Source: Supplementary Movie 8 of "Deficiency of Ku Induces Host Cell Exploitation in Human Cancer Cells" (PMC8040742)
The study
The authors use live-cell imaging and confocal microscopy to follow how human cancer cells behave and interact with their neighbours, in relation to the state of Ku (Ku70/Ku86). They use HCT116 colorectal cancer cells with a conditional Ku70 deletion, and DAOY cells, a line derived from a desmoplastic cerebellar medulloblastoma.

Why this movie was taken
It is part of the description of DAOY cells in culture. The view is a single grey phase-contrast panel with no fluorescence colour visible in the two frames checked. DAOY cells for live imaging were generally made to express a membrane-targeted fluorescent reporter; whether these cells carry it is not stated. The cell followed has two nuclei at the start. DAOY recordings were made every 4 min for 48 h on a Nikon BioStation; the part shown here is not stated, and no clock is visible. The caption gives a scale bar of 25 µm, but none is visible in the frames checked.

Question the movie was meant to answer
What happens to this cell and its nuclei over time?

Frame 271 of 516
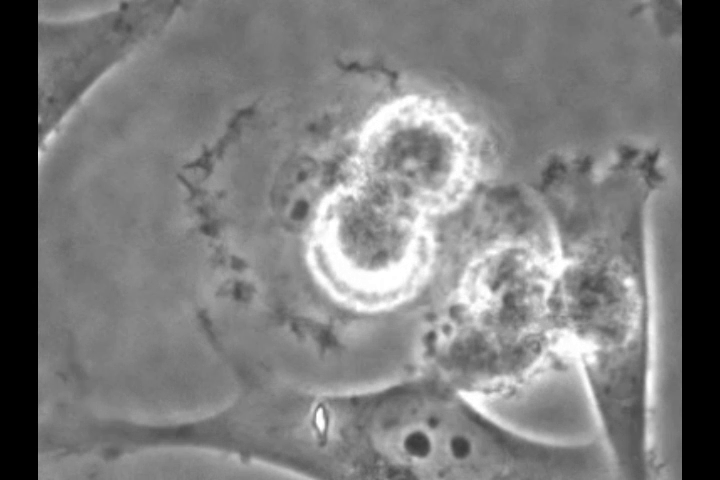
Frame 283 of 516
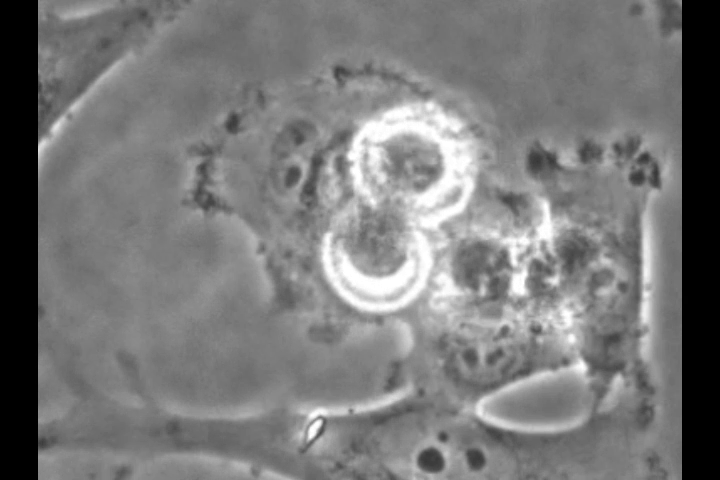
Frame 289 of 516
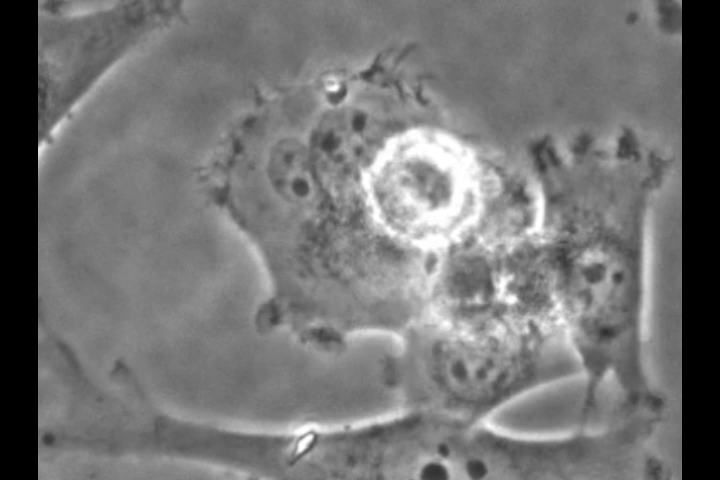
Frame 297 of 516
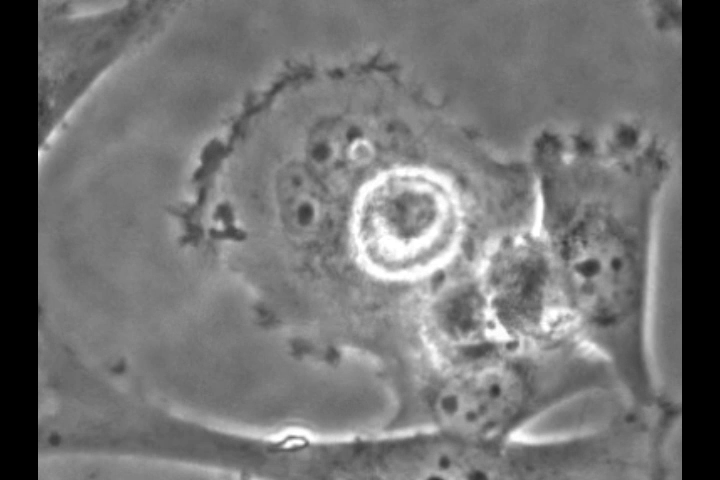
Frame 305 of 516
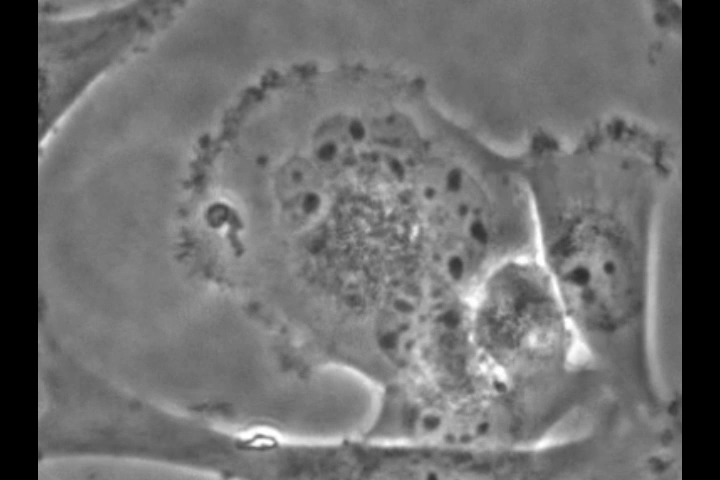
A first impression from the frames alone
A nucleus with large, mature-looking nucleoli appears as soon as the round lobe flattens, so rounding probably outlasted mitosis. At 297 the last lobe is a bright-rimmed sphere with no clear nucleus. At 305 and 309 a large nucleus with several big dark nucleoli lies where the sphere had covered the cell. Large nucleoli normally take tens of minutes to rebuild after mitosis, not the one or two recorded images available (nominally 4–8 min). The nucleus had therefore probably re-formed inside or under the lobe while the cortex stayed contracted. This weakens the idea that the lobes stayed round because Cdk1 loss was delayed locally, and favours persistent cortical tension or poor adhesion. Phase contrast cannot see into a tall sphere, so missing nucleoli in a round lobe do not show that it is mitotic.

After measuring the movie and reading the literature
Nucleus appears when a round lobe flattens
In one cell that failed to divide, the last of two round lobes flattened and a finished-looking nucleus was there in the next recorded image, so it was probably built earlier and hidden by the bright ball; the other lobe showed no such nucleus.

What cannot be tested comes first. This is one cell in phase contrast, with no nuclear marker, z-stack or drug, so the moment its nucleus re-formed and the reason its lobes stayed round are both out of reach.

A DAOY cell with two nuclei rounds up and fails to divide. One part spreads flat; two stay as bright balls. The reader saw that when the last ball flattens, a nucleus with large nucleoli is there, and argued that roundness outlasted mitosis.

The event is real and sharper than stated. The file's 516 frames are 120 images. The ball is present in the f296-300 image and gone at f301. Clocked movie 6 implies 4 min per image. The new nucleoli are as dark as those of nuclei already in view. Nucleoli normally take tens of minutes to rebuild (established knowledge), so this nucleus was probably complete and hidden.

This holds for 1 of 2 lobes. The first lobe flattens at f288 and no nucleolus-dark pixel appears in its footprint through f301. Its nucleus is unaccounted for, and the one seen later could even be it.

I had thought the nucleus could be seen at the ball's rim one image earlier: three spots at f296 match the later nucleoli. The same test fails at f292 and f288, and the spots are paler and move unlike their surroundings. Whether the nucleus lay inside or beneath the ball stays open.

The timing within the cell is firmer. A nucleolus is visible in the flat part about 50 min after the shape breaks at f176, while the balls flatten at about 104 and 116 min. One neighbour's daughters show nucleoli about 35 min after splitting.

Two of four other movies help. In movie 7 a round cell uncovers a host nucleus as it moves off, also seen in Fig S5D. In movie 6 one daughter takes about 75-120 min to flatten, so in that one case slow flattening occurred without an obvious failed division.

Cause is untested. The image argues against mitosis lasting until flattening. It does not separate cortical tension from poor adhesion or slow furrow regression, and allows an earlier local Cdk1 delay.

The paper reports only faulty cytokinesis and a multinucleated cell; no supplementary figure belongs to Movie 8. Sarcoma cells are already known to re-form nuclear membranes before a furrow reverses. What is left is one timed example, mostly unmasking.

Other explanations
1) Nucleus assembled only at flattening (local late mitotic exit): about 7%. For: no nucleus resolved in the sphere; rim spots not traceable before f296. Against: full-contrast nucleoli within one interval; flat part already in interphase.
2) Nucleus moved in from elsewhere in the cell: about 10%. For: flat features shift 8-11 px and candidates 10-25 px in that interval; the sphere drifts over the cell; the first lobe's nucleus is not accounted for, so this nucleus could be either lobe's. Against: no other visible nucleus disappears. 
3) Sampling gap or splice: about 2%. The f300->301 difference (12.6) is in the range of nearby steps (10-15).
4) Sphere was a different cell that fused or left: about 10%, overlapping the main reading. For: movie 7 shows spheres on giant cells. Against: both lobes come visibly from the dividing cell. Occlusion would stand.
5) Rim spots at f296 are optical fringe or granules: about 45% for the spots alone, given the failure at f292 and f288. It would not remove the f301 result.

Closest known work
Nearest, opened: PMC2669054, live phase imaging of myxofibrosarcoma cells: nuclear membranes emerge at telophase, constriction then stops and reverses, leaving several nuclei in one cell. Same: nuclei re-form before a failed furrow is undone. Left as new: only a description, in one DAOY cell, of lobes staying round about 65 min after a nucleolus is seen elsewhere in the same cell, at 4-min instead of 15-min sampling. Also opened in passages: PMC5569077, fly neuroblasts with trailing chromatids prolong cortical myosin AND delay envelope reassembly, i.e. the two go together, which is a caution against assuming they are uncoupled here. PMC5023730, review: nucleolar machinery gathers in telophase, nucleus re-forms within 30/90 min of breakdown. Abstract openings only: PMC4891019, PMC3071733, PMC10104879, PMC9106588.

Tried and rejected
Went against the reading: (a) first lobe, no nucleus in its footprint after flattening, f288-301; (b) rim spots not found as a matching triangle at f292 or f288; (c) rim spots paler than nucleoli and moving unlike the flat features; (d) new nucleoli grow somewhat in dark area from f301 to f309 (+16%, +10%, +65%), a hint of growth or of clearing glare. 
No result: reading the sphere's inside (8% of crop pixels saturated at f296); movies 9 and 3 too small in the frame; registration patches disagree at f292->296, so only f296->301 is used. Random-placement match rate of 0.7% is kept only as a weak guide, because the spots were chosen first.

